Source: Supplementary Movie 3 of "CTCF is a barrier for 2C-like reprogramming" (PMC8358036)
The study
The authors work with cultured mouse embryonic stem cells (ESC). A small fraction of cells in such cultures (about 1-2%) transiently resembles the 2-cell embryo ("2C-like" cells). The authors study what controls this state, including the role of CTCF, a DNA-binding protein that helps organise chromosome folding.

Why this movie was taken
It follows living ESC in which both Ctcf copies carry an auxin-inducible degron fused to eGFP, so adding auxin destroys CTCF. The cells also carry LTR-RFP, a red reporter driven by a MERVL retroviral promoter and used to label 2C-like cells. Single panel: transmitted light in grey, RFP in red; no green channel is evident. No untreated control is shown beside it. The methods give one image every 15 or 20 min for 43-48 h across experiments; the exact interval and the start time relative to auxin addition are not stated for this file. No clock is printed. The scale bar is unlabelled (the related figure uses 100 µm).

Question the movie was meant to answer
After auxin is added, how do the red reporter signal and the behaviour of individual cells change over time, and do red and non-red cells differ?

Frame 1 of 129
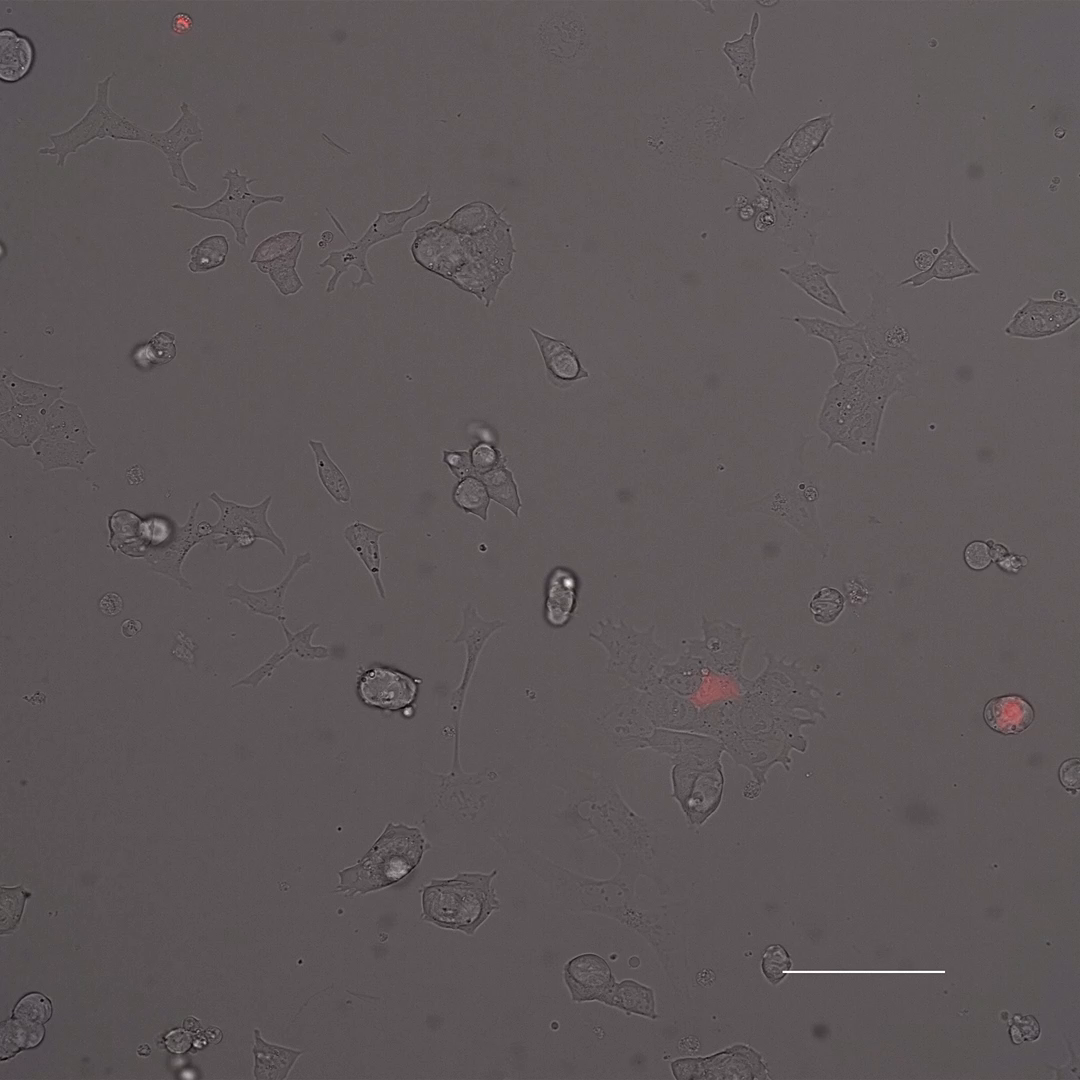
These mouse embryonic stem cells normally self-renew in culture, while about 1-2% drift briefly into a 2C-like state and reactivate MERVL, an endogenous retrovirus whose LTRs act as promoters for genes of the 2-cell embryo. In most ESC, repressive chromatin keeps these elements silent, so LTR-RFP reports that the silencing has been lifted. CTCF halts loop-extruding cohesin and so sets many chromatin loops and domain borders; auxin recruits an SCF-TIR1 ubiquitin ligase to the degron-tagged protein and sends it to the proteasome, in other systems within hours. The experiment asks whether cells lacking CTCF enter the 2C-like state more often, and how they fare. CTCF itself cannot be followed here, because no eGFP is shown.

At the start, the reporter is off in nearly all cells. RFP is clear in one flat cell within a spread colony and in one rounded, isolated cell, and faint in a cell of a small pair; a small bright body near the top edge may be a dying cell or fragment. The culture is sparse: many cells are spread with thin protrusions, others form compact clusters, and granular remnants suggest some death already. RFP is stable enough that these cells may have activated MERVL before filming, so they cannot yet be attributed to CTCF loss.

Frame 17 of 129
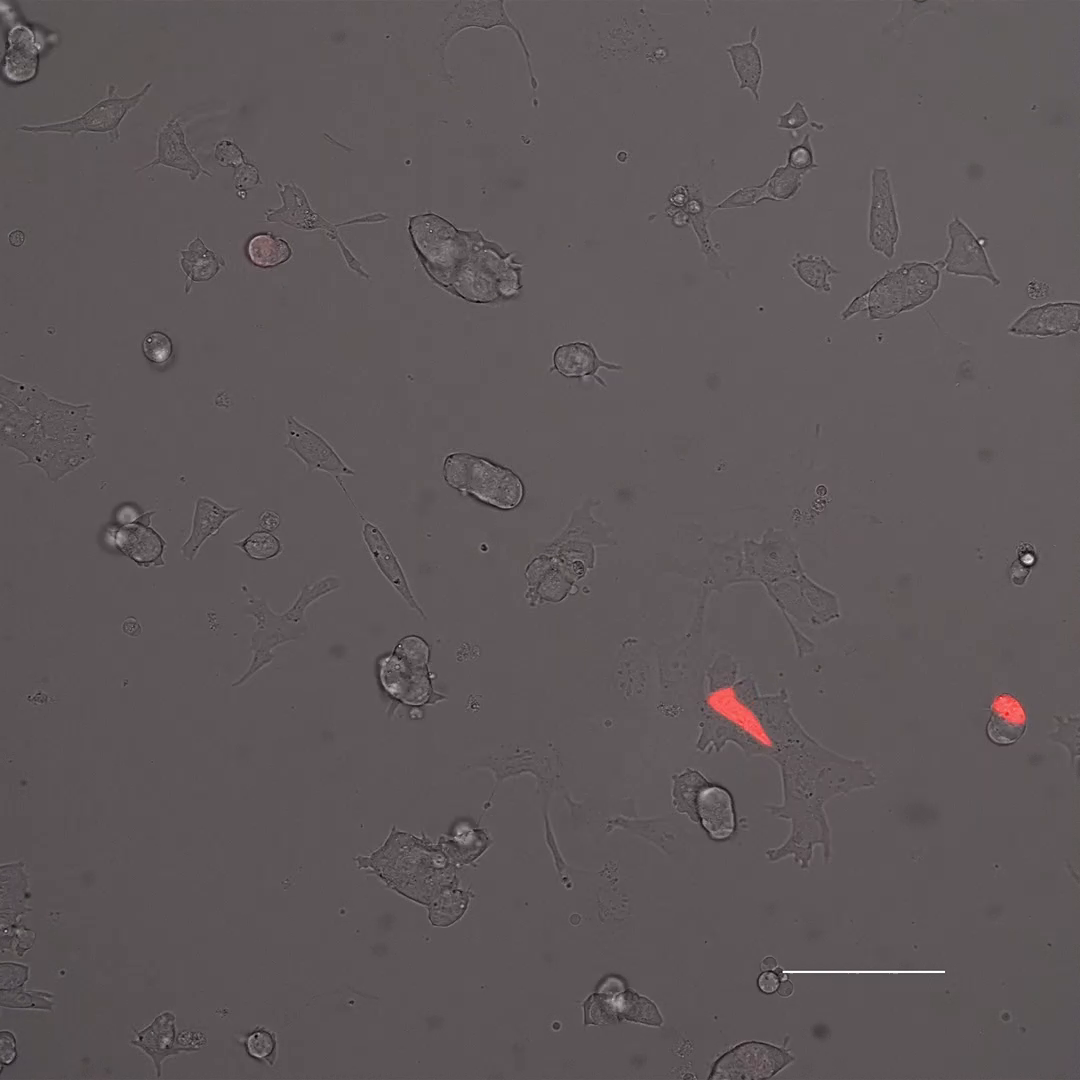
Two cells are building up RFP, so their MERVL promoters are probably active during filming, not just leaving old protein behind. In the spread colony, the positive cell's total signal more than doubles in the first 1-1.5 h while it is still flat; it then draws together and re-extends as a bright spindle, clinging to an RFP-negative neighbour. Contraction should not raise the total, so new synthesis is the better explanation. Because RFP must be translated and mature, the promoter switched on earlier, so CTCF loss is still not shown to be the cause.

The isolated rounded cell does the same after a delay. A small RFP-bright body touches it and then leaves; the cell dims, then brightens about fivefold over 2-3 h beside an RFP-negative partner. It keeps the same dark vacuole, so it was not replaced by the visitor. The faint cell of the small pair has rounded up but stays dim.

No wave of new RFP-positive cells appears over these roughly 4-5 h. Negative cells still migrate, and one loose cluster compacts into a smooth oval, probably through cadherin adhesion.

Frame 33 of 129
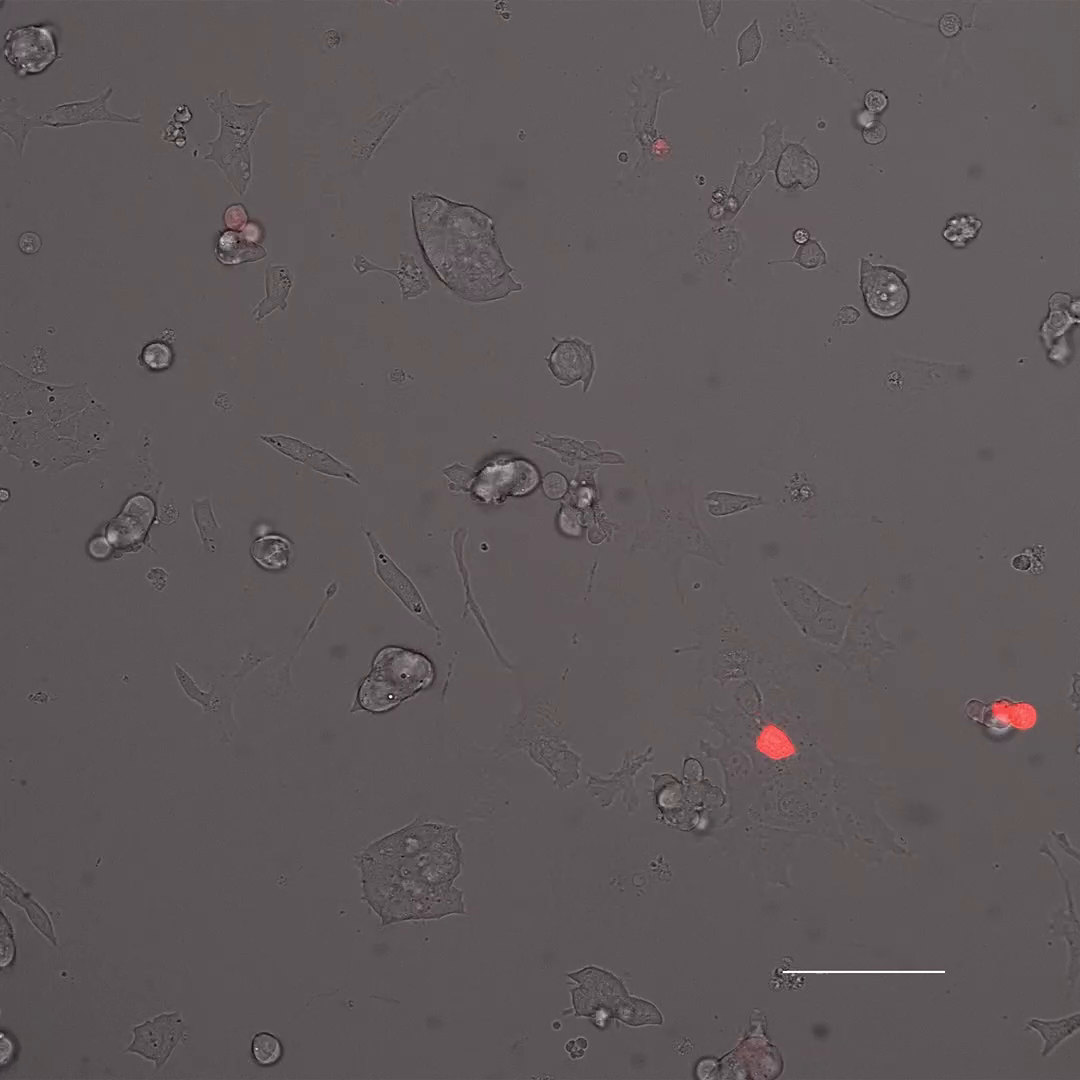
Reporter-positive cells are following different fates, while a reporter-negative cell completes an ordinary division. Near the small pair, that negative cell rounds to a smooth sphere, splits into two equal daughters and both re-spread, all within about an hour, so CTCF-degron cells can still divide at this stage.

The bright cell in the spread colony keeps its RFP for another 4-5 h and draws in from a spindle to a compact polygon, still undivided. Retained RFP alone cannot show that MERVL is still active, because the protein is long-lived. The isolated positive cell becomes two-lobed and ends as two overlapping bright bodies, possibly by division.

Another strongly positive round cell drifts in near the top, already bright, and settles on a spread RFP-negative cell. Within one frame interval it collapses to a small, dim, granular body that stays on that cell, which fits death with membrane rupture. The dim cell of the small pair has become two faint round bodies, by division or by fragmentation. A cluster at the lower edge carries weak, slowly rising RFP, possibly early activation.

Reporter-negative cells also break into granular remnants, so death is not confined to RFP-positive cells. The large lobed cluster smooths and enlarges.

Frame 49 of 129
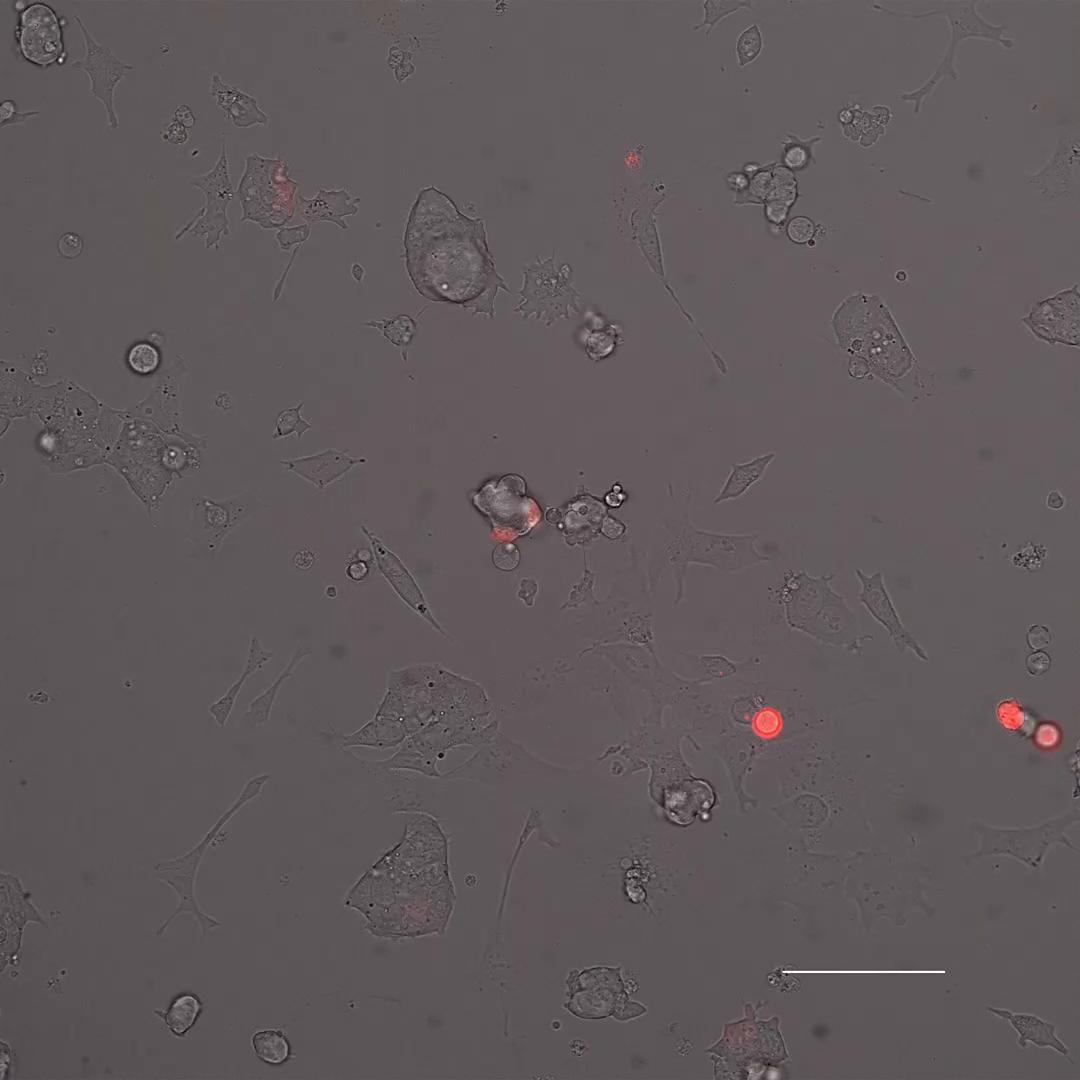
The brightest reporter-positive cell now loses its spread shape: within about 40 min it draws in from a polygon to a sphere, then stays round, undivided and bright for about 3.5-4.5 h. A reporter-negative cell in this culture rounded and divided within two frame intervals earlier, so stalled mitosis or loss of adhesion before death seems more likely here than normal mitosis. Its retained RFP and smooth outline suggest the membrane is still intact.

In the bright group near the edge, one positive body detaches and floats to the field margin. A speckled, vacuolated cell stays in place with its RFP, and a dimmer round body beside it brightens over about 2 h into a smooth positive sphere.

New RFP also appears at the margin of the central cluster and strengthens about tenfold within 2-3 h in two patches. This fits MERVL activation during filming, although cells rearranging within the cluster could also expose it. The two faint round bodies flatten into a weakly positive spread area, so at least one was probably alive. The lower-edge cluster stays weak.

RFP-negative clusters flatten into spread colonies, so adhesion is not failing across the culture.

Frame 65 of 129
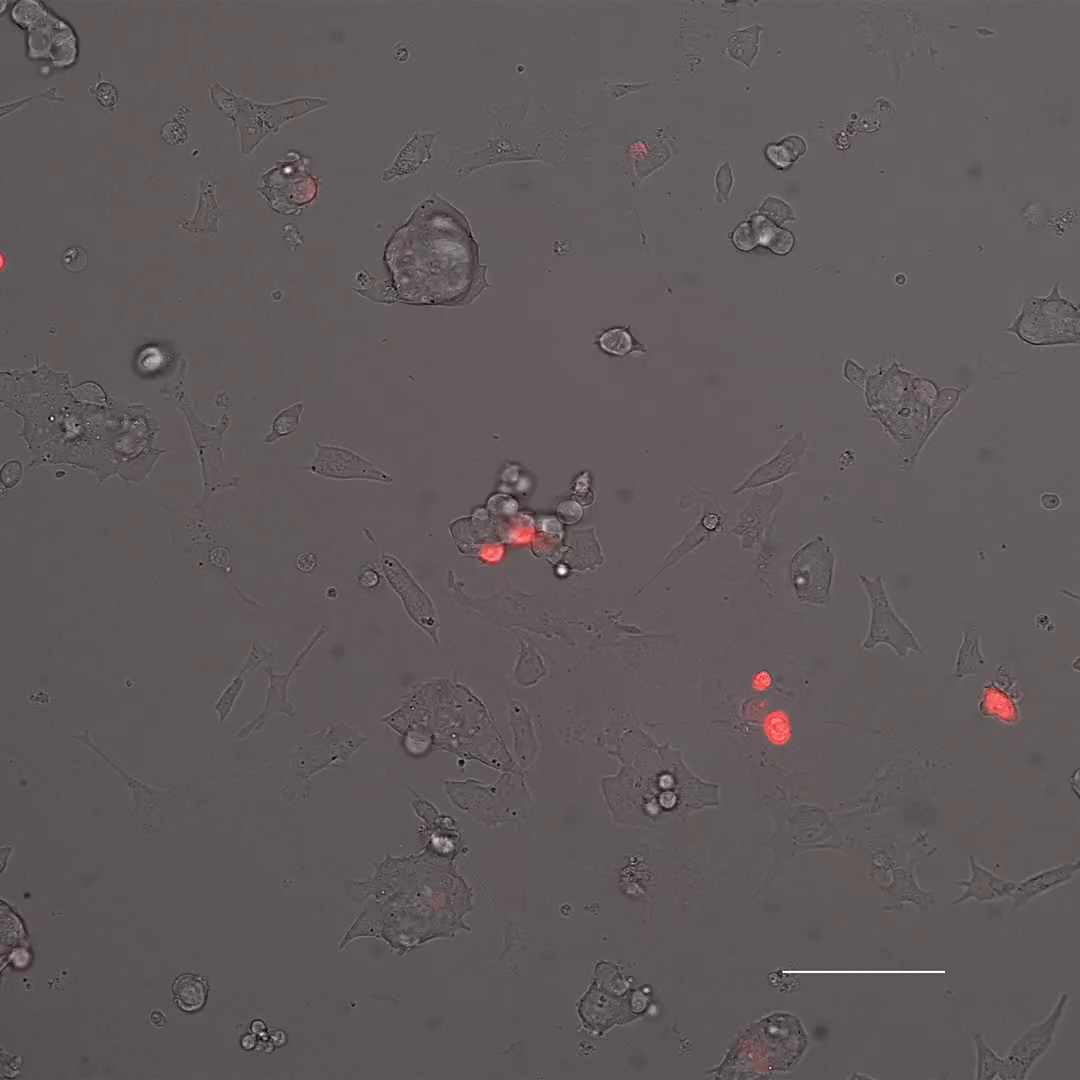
The reporter-positive cell that had rounded up in the spread colony now seems to be dying. It stays a smooth sphere for about another 2 h, then turns lobed and coarse without visible division or re-spreading. This fits apoptosis better than prolonged mitosis, and its RFP is not yet lost. A nearby cell with no clear diffuse RFP becomes positive over 1-2 h, first as a compact oval and then as a longer spindle. Its total signal rises about fivefold before it shrinks abruptly, within one interval, to a bright compact body. The gain therefore came before the contraction, which favours new MERVL activity.

In the central cluster, both RFP patches brighten as it joins its neighbour, strengthening the case for activation during filming.

In the bright group near the edge, the speckled positive cell flattens into a polygon and keeps its RFP. Its smooth round partner, which had been shifting from side to side, is gone within one interval, so it was probably loosely held and floated away.

One RFP-negative cell rounds up and re-spreads within a few hours, so rounding alone is not death.

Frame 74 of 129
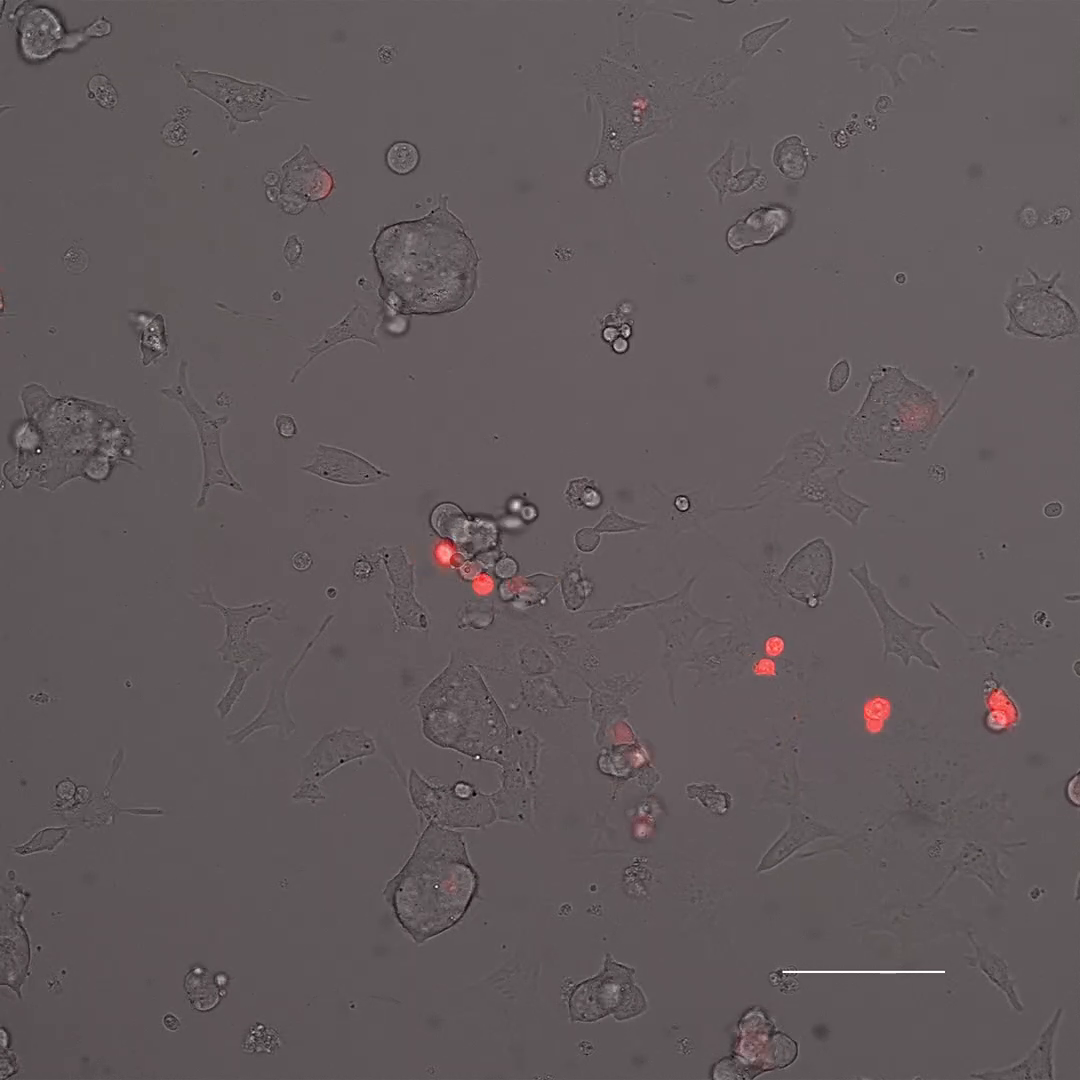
Weak RFP now appears in more cells, sometimes before their shape changes. In the colony on the right, a patch strengthens while the cells stay flat, which favours MERVL activation during filming over simple concentration. In the spread group below the bright cells, one cell is already faintly positive while flat; its RFP brightens within about an hour as the cells pull together, so concentration may add to new protein. Just below, weakly positive bodies look granular and lobed; blebbing and fragmentation cannot yet be told apart.

Beside the dying-looking sphere, the dim flat cell brightens, then contracts abruptly into a compact body. The sphere itself moves away, so it has probably lost its attachment. It becomes two-lobed but keeps its total RFP, so the membrane has probably not ruptured; late division and blebbing both remain possible. In the central cluster, the two positive cells become separate spheres at its margin.

One RFP-negative cell holds its shape, then breaks into small spheres within about an hour, probably by apoptosis, so death is still not confined to reporter-positive cells.

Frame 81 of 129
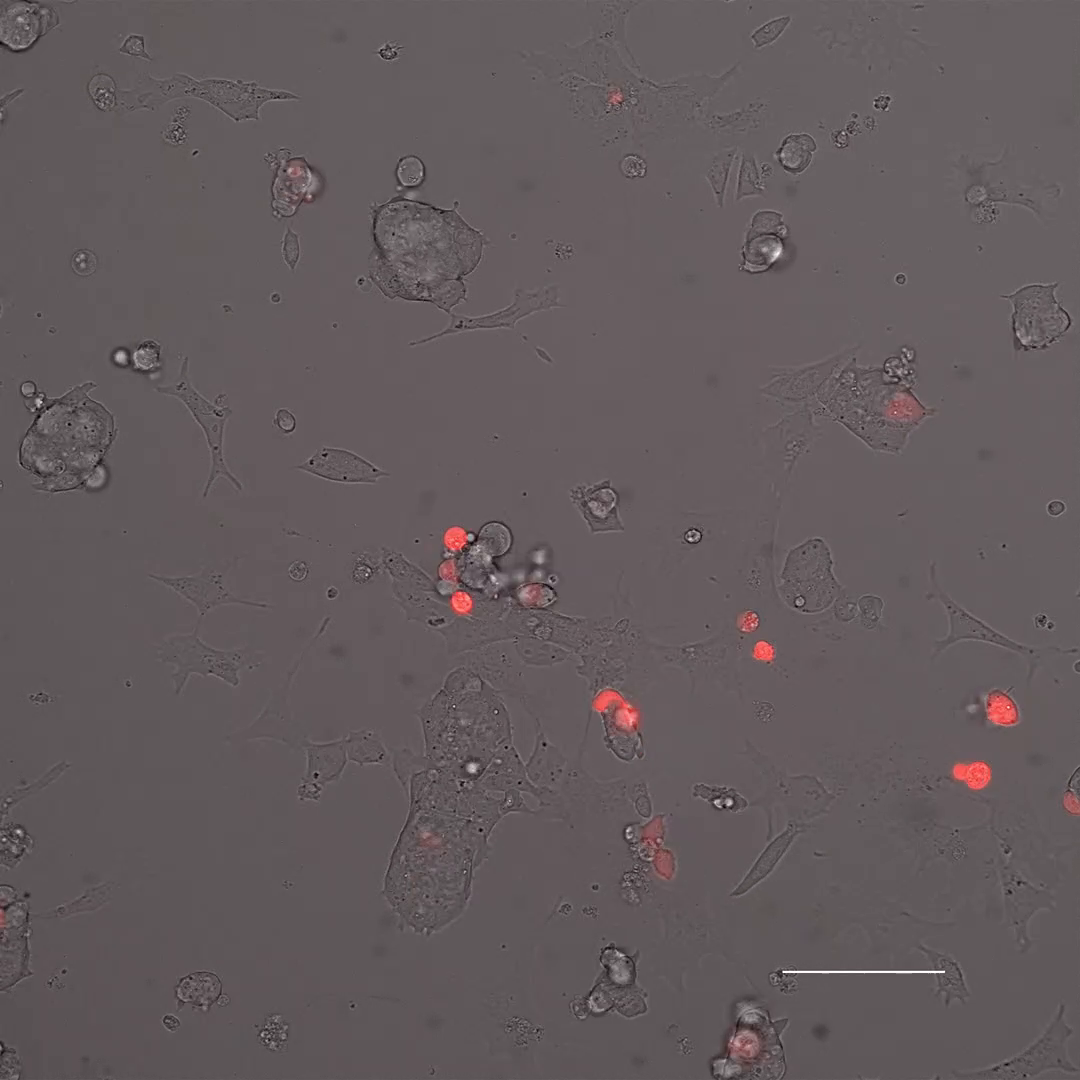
More cells are probably accumulating RFP while some older positive cells fail. Over about 2 h, the spread group below the bright cells goes from weak to strong signal, its total rising about fourfold while the positive area enlarges. Contraction could not do that, so new RFP from active MERVL probably dominates. Just below it, the granular, weakly positive bodies now form smoother, partly elongated positive cells, so at least some are alive. In the colony on the right, the patch sharpens and brightens in a cell that stays attached. The small spheres now touching that colony are the RFP-negative remnants that drifted across, not debris from the positive cell.

In the pair of compact positive bodies, one abruptly turns granular and loses RFP, consistent with late apoptosis and a leaking membrane, while its partner stays bright. The detached sphere keeps drifting with one unequal lobe, which favours a persistent bleb over normal division, and it retains RFP.

Large, mostly RFP-negative colonies still flatten and merge, so adhesion persists.

